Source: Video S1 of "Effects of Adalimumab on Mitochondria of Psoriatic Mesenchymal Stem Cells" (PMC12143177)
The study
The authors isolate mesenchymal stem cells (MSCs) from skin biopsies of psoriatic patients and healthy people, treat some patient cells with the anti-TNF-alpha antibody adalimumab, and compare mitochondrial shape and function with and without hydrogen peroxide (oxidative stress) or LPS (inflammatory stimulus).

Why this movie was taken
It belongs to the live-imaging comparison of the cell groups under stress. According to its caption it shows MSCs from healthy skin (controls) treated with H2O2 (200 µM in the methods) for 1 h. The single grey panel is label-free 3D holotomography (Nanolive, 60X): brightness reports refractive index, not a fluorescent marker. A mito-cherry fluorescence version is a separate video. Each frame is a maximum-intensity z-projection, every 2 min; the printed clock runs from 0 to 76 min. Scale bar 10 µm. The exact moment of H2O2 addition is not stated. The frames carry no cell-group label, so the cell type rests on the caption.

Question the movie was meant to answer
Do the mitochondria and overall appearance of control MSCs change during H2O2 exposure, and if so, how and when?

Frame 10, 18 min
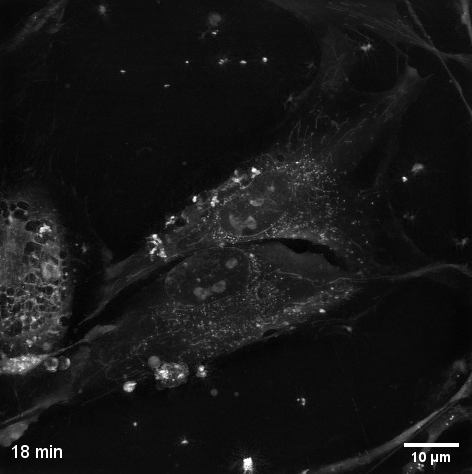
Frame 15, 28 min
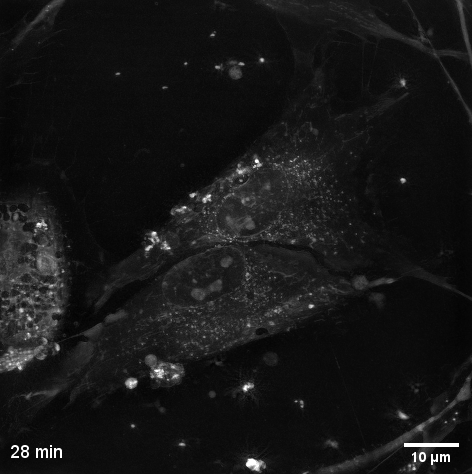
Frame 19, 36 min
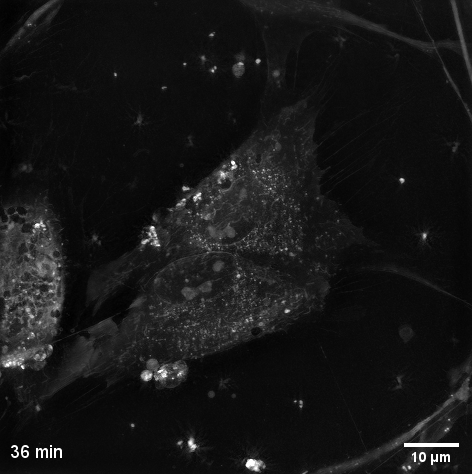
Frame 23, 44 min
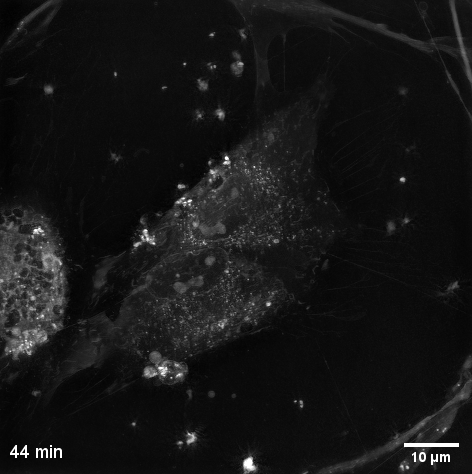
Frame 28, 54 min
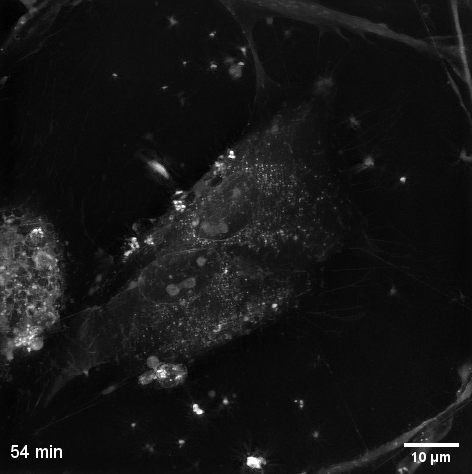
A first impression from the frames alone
The dense tip of the neighbour's strand travels along the lower MSC, then stays as a bead beside its nucleus. Seen: the dense tip on the thin stalk at 12 min moves along the lower MSC's margin to the near pole of its nucleus by about 38 min, roughly 10 µm by eye. It then stays beside the nuclear envelope, looks like a compact round bead by about 58-66 min, and is drawn out along the strand from about 70 min. The notes treat the early tip, the sheet and the late strand separately; the frames suggest one structure lasting over an hour. Inference: a process of the neighbour or of an unlabelled cell may crawl over the MSC and anchor near its nucleus, giving a mechanical or transfer link between a vacuolated and an intact cell. A retraction fibre with a swelling, or a fold of the lower MSC, remains possible.

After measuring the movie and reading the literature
Creeping cell tip splits; half parks by nucleus
In the one event seen, a dense knob at the edge of a vacuole-filled cell creeps along the rim of the next stem cell and divides, and the front piece comes to rest as a bead beside that cell's nucleus; whose cell the knob belongs to, and whether it pulls or transfers anything, cannot be told from the movie.

The deciding tests for ownership, depth and tension cannot be run: the movie is a projection, the neighbour carries no label, and there is no untreated movie. One automatic test went against the single-structure reading: followed from frame 1 without hand choices, the head leads to the sheet or is lost, and reaches the bead in 0 of 9 settings.

What is seen is one event. A dense head is already at the margin of a vacuole-filled cell at 0 min. It lobes, is tied to that margin by a thin stalk at 16-22 min, and fans fine filaments over the lower MSC at 20-22 min. At 24 min it is one elongated body; at 26 min it is two. The rear piece stays on the stalk and spreads into a sheet; the front piece goes on. From 26 min the front piece links automatically to the bead in 4 of 9 settings, and the other 5 simply lose it. By hand-seeded tracking the whole path is 16.8 µm in 38 min, about 0.44 µm/min, and the bead then sits mostly 2-2.7 µm from the nuclear pole. Drift is far too small to explain this.

The reader's title is thus partly right: a tip does travel and a bead does stay, but the bead is half of the tip, and no strand is resolved behind it from 32 to 50 min; a line returns steadily from 58 min.

The best guess, about 55%, is a ruffling process of the neighbour or of a cell beneath it. A second spiky head on the same line at 66-76 min fits. The mito-cherry channel does not decide it: the head is dim, but so are some mitochondria-free patches of the lower cell and the gap. A retracting edge of the lower MSC remains the main rival; in another movie a dense knob is drawn back toward its own cell.

Anchoring is weakened. The nucleus begins to shift while the tip is about 7 µm away, and the right margins of both cells withdraw then. Afterwards the bead merely rides with the cell. No transfer is shown.

None of 4 other RI movies shows the event on sampled frames. The paper discusses only mitochondria and related functions; Fig. 2a prints end-point stills of this field and Fig. 3 assays. Ruffles that become extensions and sheets are known, hMSCs included. What is left as new is the resting place beside another cell's nucleus, n = 1: a modest case of ordinary protrusive behaviour.

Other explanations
1. Lower MSC's own retracting edge, ruffle or swelling (about 25%). For: both cells' margins withdraw in the same period; a PSO-MSC draws a dense knob toward itself; cherry cannot exclude it. Against: starts against the neighbour, stalk to the neighbour, forward lobes.
2. Bulge sliding on a pre-existing bridge or nanotube (about 10%). For: faint line ahead of the head at 0-4 min. Against: the head divides, spreads as a sheet and bears filaments.
3. Two structures: an early head that becomes only the sheet, and a separate front piece that becomes the bead (about 10%). For: 0 of 9 hand-free links from frame 1 reach the bead; backward links stop at frame 12. Against: at 24 min the head is one elongated body that separates into two at 26 min.
Drift, focus or splicing: rejected.

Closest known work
Nearest opened: PMC7374753 (in part). Fibroblastic cells, hMSCs included, form ruffles and lateral extensions that engage fibres and fill in as sheets. Same: ruffle, extension, sheet. Differs: synthetic fibres, and ruffles at 6.58 µm/min, about 15 times faster than here.
PMC12321103 (opened in part): adipose MSC to RPE-1 nanotubes with labelled mitochondrial transfer under stress. Differs: no transfer or tube shown here.
PMC9806176 (opened in part): mitochondria moving one way in urothelial nanotubes. Differs: no clear cherry mitochondria in this head.
PMC9982589 (opened in part): protrusive tips coupled to the nucleus of the SAME cell.
PMC7617726 and PMC9950420 (abstracts only): swellings on retraction fibres (migrasomes). PMC2927909 (abstract only): contact inhibition.
Left as new: a dividing tip whose front piece comes to rest beside another cell's nucleus, n = 1, in a short abstract-level search.

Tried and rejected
Hand-free tracking from frame 1: 0 of 9 reach the bead. From 26 min forward: 4 of 9, rest lost; backward: 4 of 9 to 26 min, none past frame 13. Cherry as ownership test: not diagnostic once lamella and gap are measured; my earlier contrast with the bright cell body overstated it. Cherry near the bead rises from about 7-10 to 14-19, but the lower cell's haze surrounds it, so it is no evidence of transfer. Continuous strand: not supported at 32-50 min. Bead pulling the nucleus: unneeded. Drift: rejected. Repeat: 0 of 4 RI movies. Cannot be run: z-position (projections only), two-colour membrane label, laser cutting, H2O2 dependence (no untreated movie).

